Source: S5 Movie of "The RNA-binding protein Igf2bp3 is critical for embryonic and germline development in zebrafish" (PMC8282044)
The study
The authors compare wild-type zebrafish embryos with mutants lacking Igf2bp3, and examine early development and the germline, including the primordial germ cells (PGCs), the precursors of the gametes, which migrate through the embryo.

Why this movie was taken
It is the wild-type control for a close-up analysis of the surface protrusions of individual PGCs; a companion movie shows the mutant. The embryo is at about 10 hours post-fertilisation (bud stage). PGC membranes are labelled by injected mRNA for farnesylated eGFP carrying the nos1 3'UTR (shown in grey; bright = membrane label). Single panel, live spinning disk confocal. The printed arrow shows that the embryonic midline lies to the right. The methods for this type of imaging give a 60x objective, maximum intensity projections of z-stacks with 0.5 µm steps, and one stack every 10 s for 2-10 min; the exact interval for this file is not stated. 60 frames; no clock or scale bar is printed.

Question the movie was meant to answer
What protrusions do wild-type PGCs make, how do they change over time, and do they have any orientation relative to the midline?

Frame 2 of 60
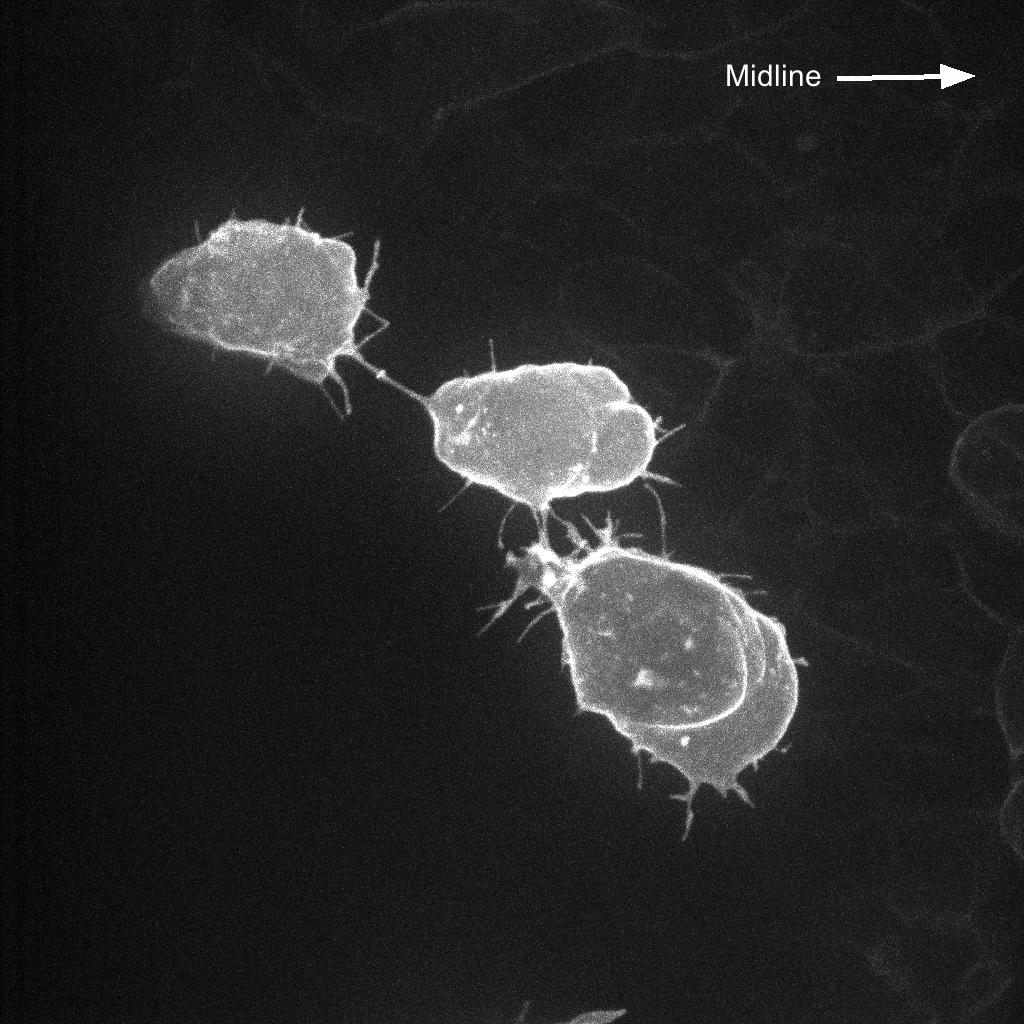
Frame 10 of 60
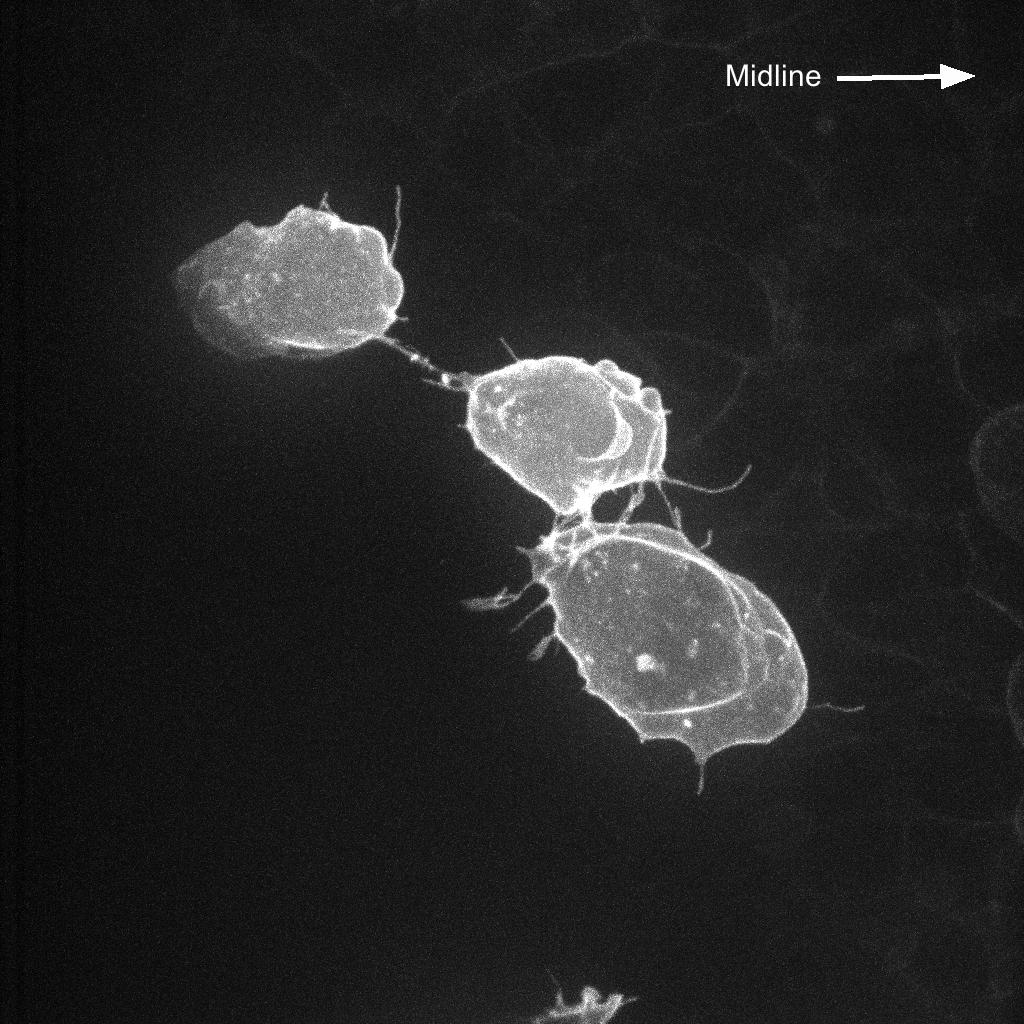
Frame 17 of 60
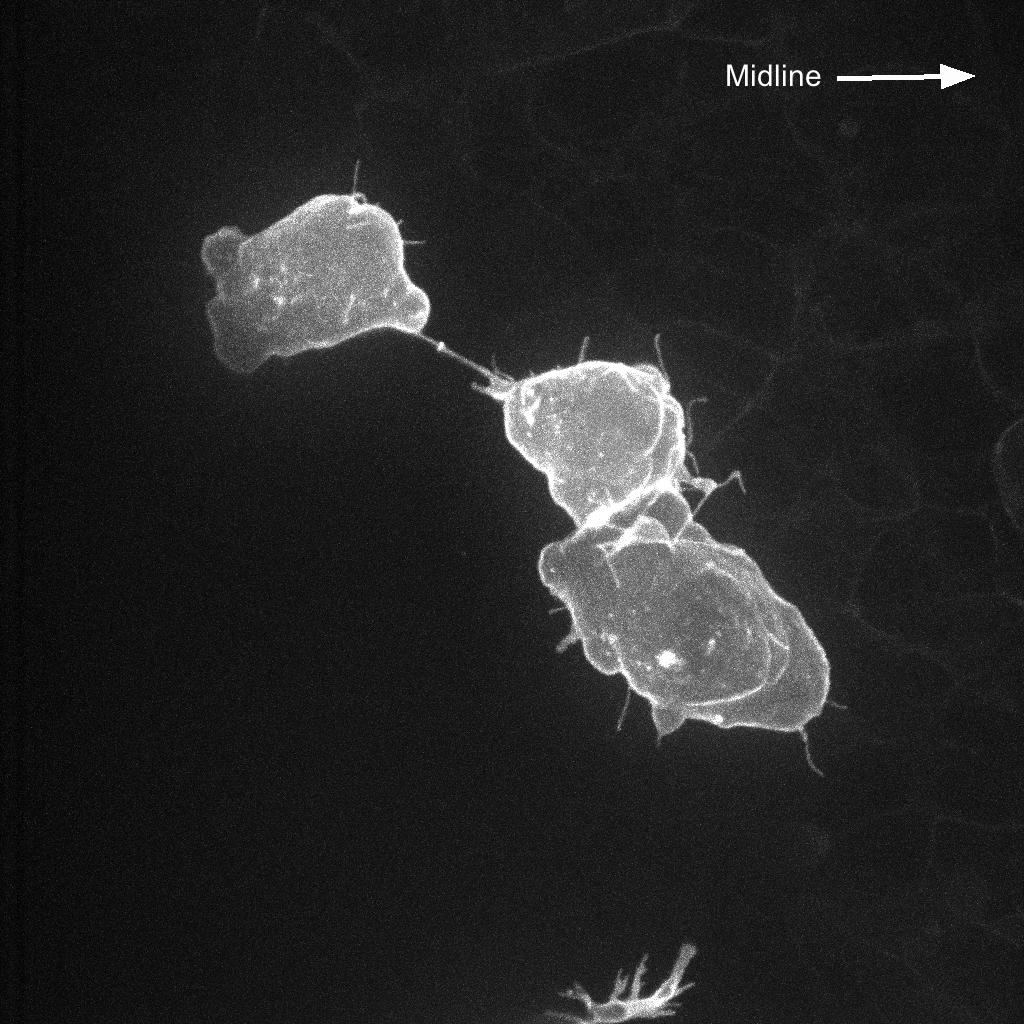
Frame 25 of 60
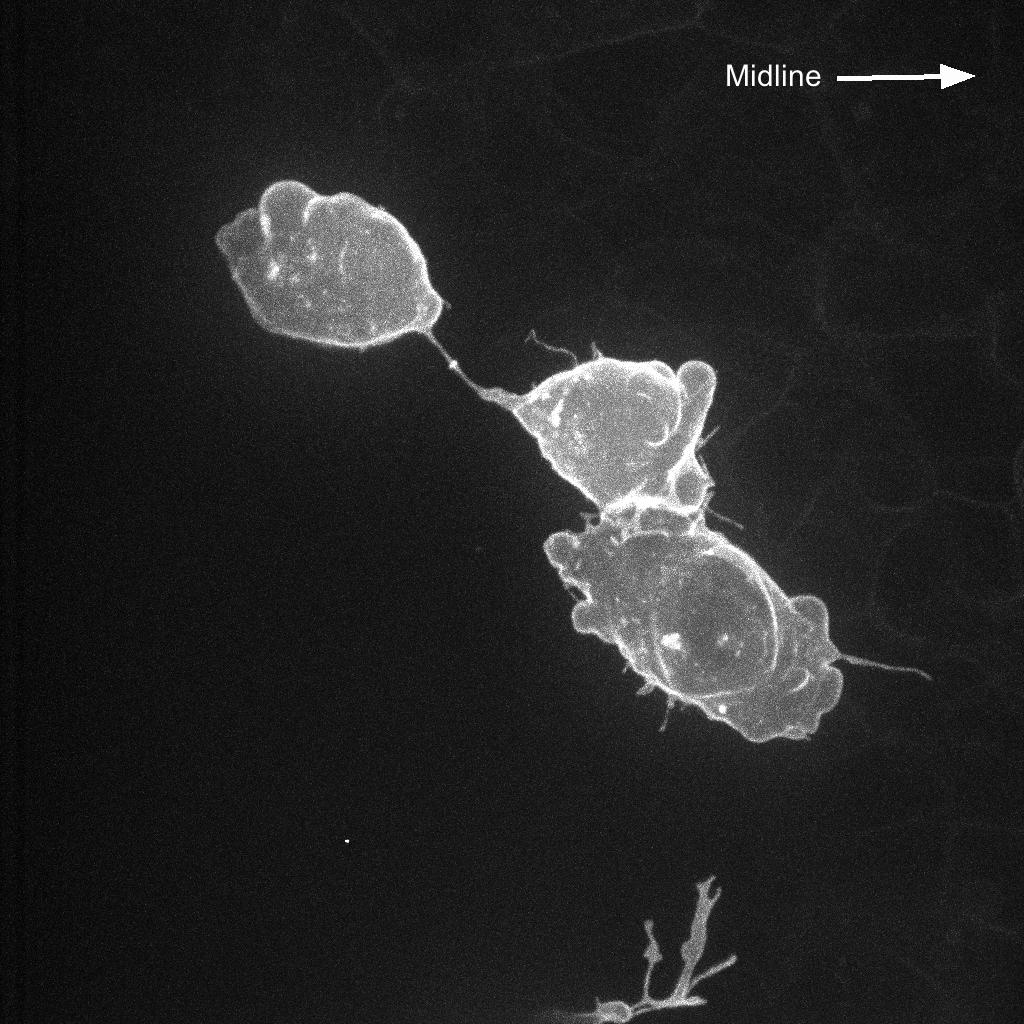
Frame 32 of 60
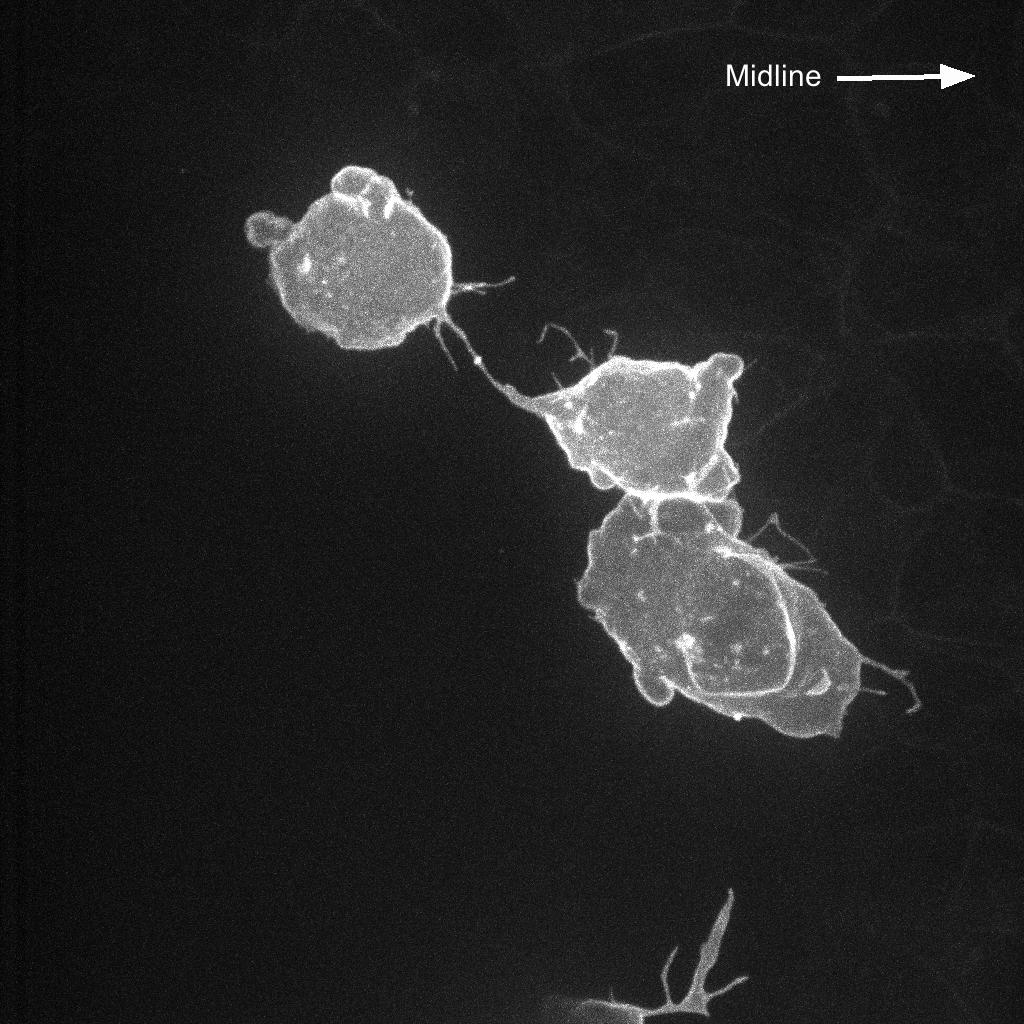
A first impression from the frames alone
Protrusions may be ordered by the intercellular thread, not only by the midline: filopodia near the thread, recurrent blebs at the poles away from it. Seen: the outlying cell bears most of its filopodia on the side where the thread attaches and blebs repeatedly on its far side (4-7, 14-19, 24-49, 56-60). The central cell blebs mainly at the pole away from the thread (19, 25-46, 46-60) and keeps curled filopodia beside the thread base (9-60). The far poles point in opposite directions relative to the midline, so one rule, blebs distal to the thread, would describe both cells better than a midline rule. The outlying cell's midline-facing side is also its thread-facing and neighbour-facing side, so the midward filopodial bias in the notes is confounded. Known: dividing cells often bleb at their poles during cytokinesis. Inference: if the thread is a cytokinetic bridge, the pair may retain mirror-symmetric cortical mechanics from division. Exceptions limit the claim: midward blebs on the outlying cell (17, 33-36, 46, 56-60), rear blebs on the central cell (22, 58-60), and midward filopodia on the central cell (2-24).

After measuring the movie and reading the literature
Thread-linked germ cell may blebs away from partner
In one pair of zebrafish germ cells joined by a thin thread, the outer cell's largest early bulges formed on the side away from the thread, but when separate bulges are counted the bias is not clearly beyond chance, and the partner cell does not show the matching pattern of thin filopodia.

The movie shows two wild-type germ cells joined by a thin beaded thread, with a third cell pressed against the central one. The first reader proposed that the thread orders protrusions: filopodia near it, blebs at the far poles.

The tests that matter most go against a firm claim. Counted as separate blebs, the outer cell's are distal in 7 of 12 events in frames 2-32 and 6 of 9 later, where the outline alone predicts about 0.55. Leaving out 45 px round the thread gives 7 of 8 and 6 of 9 against 0.60-0.61. The central cell gives 4 of 6 and 1 of 3 against 0.62. An earlier 36 of 37 repeats the same blebs over many frames and excludes thread-side ones.

What favours the proposal is size: all nine of the outer cell's largest early expansions, about seven separate sites, are distal, against four of nine later. That threshold was chosen after seeing the data, and over all sizes only 47-58% of expansions are distal. Whether the bias fades is unclear.

Filopodia do not decide it. In the outer cell 72-82% lie in the thread half and 82-88% in the midline half, and the two directions are only about 30 degrees apart. In the central cell, where they oppose, filopodia follow neither: 52-67% thread side, 38-54% midward. By eye its blebs do sit opposite the thread, but that pole faces the midline. The lower cell, with no visible thread, shows little order.

The outer cell moves about 140 px while the tissue moves about 115 px, so it hardly migrates. Known behaviour may be enough: filopodia biased by Cxcl12a, blebs distributed independently, and apolar cells protruding all round. I put this at 45%.

The main rival, at 33%, is also known: after division the cleavage side becomes the rear and blebs form opposite. A lingering bridge would fit the outer cell, but no division or marker is seen, and the review says a chemokine gradient turns both daughters toward the source.

The source paper plots filopodia against the midline in 25 cells per genotype with a modest wild-type skew and does not mention threads; Figs 5, 7 and S6 do not show protrusion angles. The mutant movie has no obvious linked pair.

So the angles are seen in one pair; cause is untested. The reader's point that thread and midline are confounded in the outer cell is correct. More linked and unlinked wild-type pairs, with known division history and an Ezrin label, are needed.

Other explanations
1. Post-division polarity in a sister pair still joined by a cytokinetic bridge (33%). For: a persistent beaded thread; PGC cleavage plane becomes the rear and blebs form opposite (PMC8260996); early large blebs of O point away from thread and midline. Against: no division or marker seen; C is no independent test since its far pole faces the midline; the review says a chemokine gradient turns both daughters toward the source; event counts weak.
2. Tissue geometry or neighbour contact (15%). For: O's far side lies over a dark region with few visible cells; an S6 cell touching a neighbour shows lobes opposite the contact in some frames. Against: the lower cell has filopodia over the same dark region.
3. Thread tension (4%). For: thread lengthens, C is drawn into a cone. Against: late expansions are unbiased although the thread is long.
4. Focus artefact alone (3%). For: early far-side blur. Against: filopodial bias persists when sharper.

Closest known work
Nearest: PMC8260996 (opened, passages), a review summarising Olguin-Olguin et al. 2021 (original not found, not opened). Same: after PGC division the cleavage-plane side becomes the rear and blebs form away from it. Left as new, if real: one WT pair with a persisting thread, where the outer cell's large early blebs also point away from the midline although the review says a gradient turns both daughters toward the source.
PMC4397908 (opened, passages): Cxcl12a sets front filopodia, and filopodia and bleb distributions are independent. No linked pairs in passages read.
PMC7588466 (keyword passages only): E-cadherin focuses blebs at the front.
PMC10110502 (keyword passages only): tissue context changes bleb frequency.
PMC9669650 (abstract only): germ cells often stay joined by bridges.

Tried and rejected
My first-draft claim of 36/37 distal blebs was withdrawn as the main evidence: it repeats the same blebs across frames and used a 45-px exclusion that favours the distal side. A clear fading of the bleb bias was downgraded, because snapshots (22/34 early, 32/44 late at 22 px) and events do not fall. Raw C counts were rejected since the thread-base cone was scored as blebs. One analysis returned nothing and was redone. The C/lower-cell split fails at frames 55, 56, 59, 60 and is approximate elsewhere. A shared filopodia rule was rejected for C.

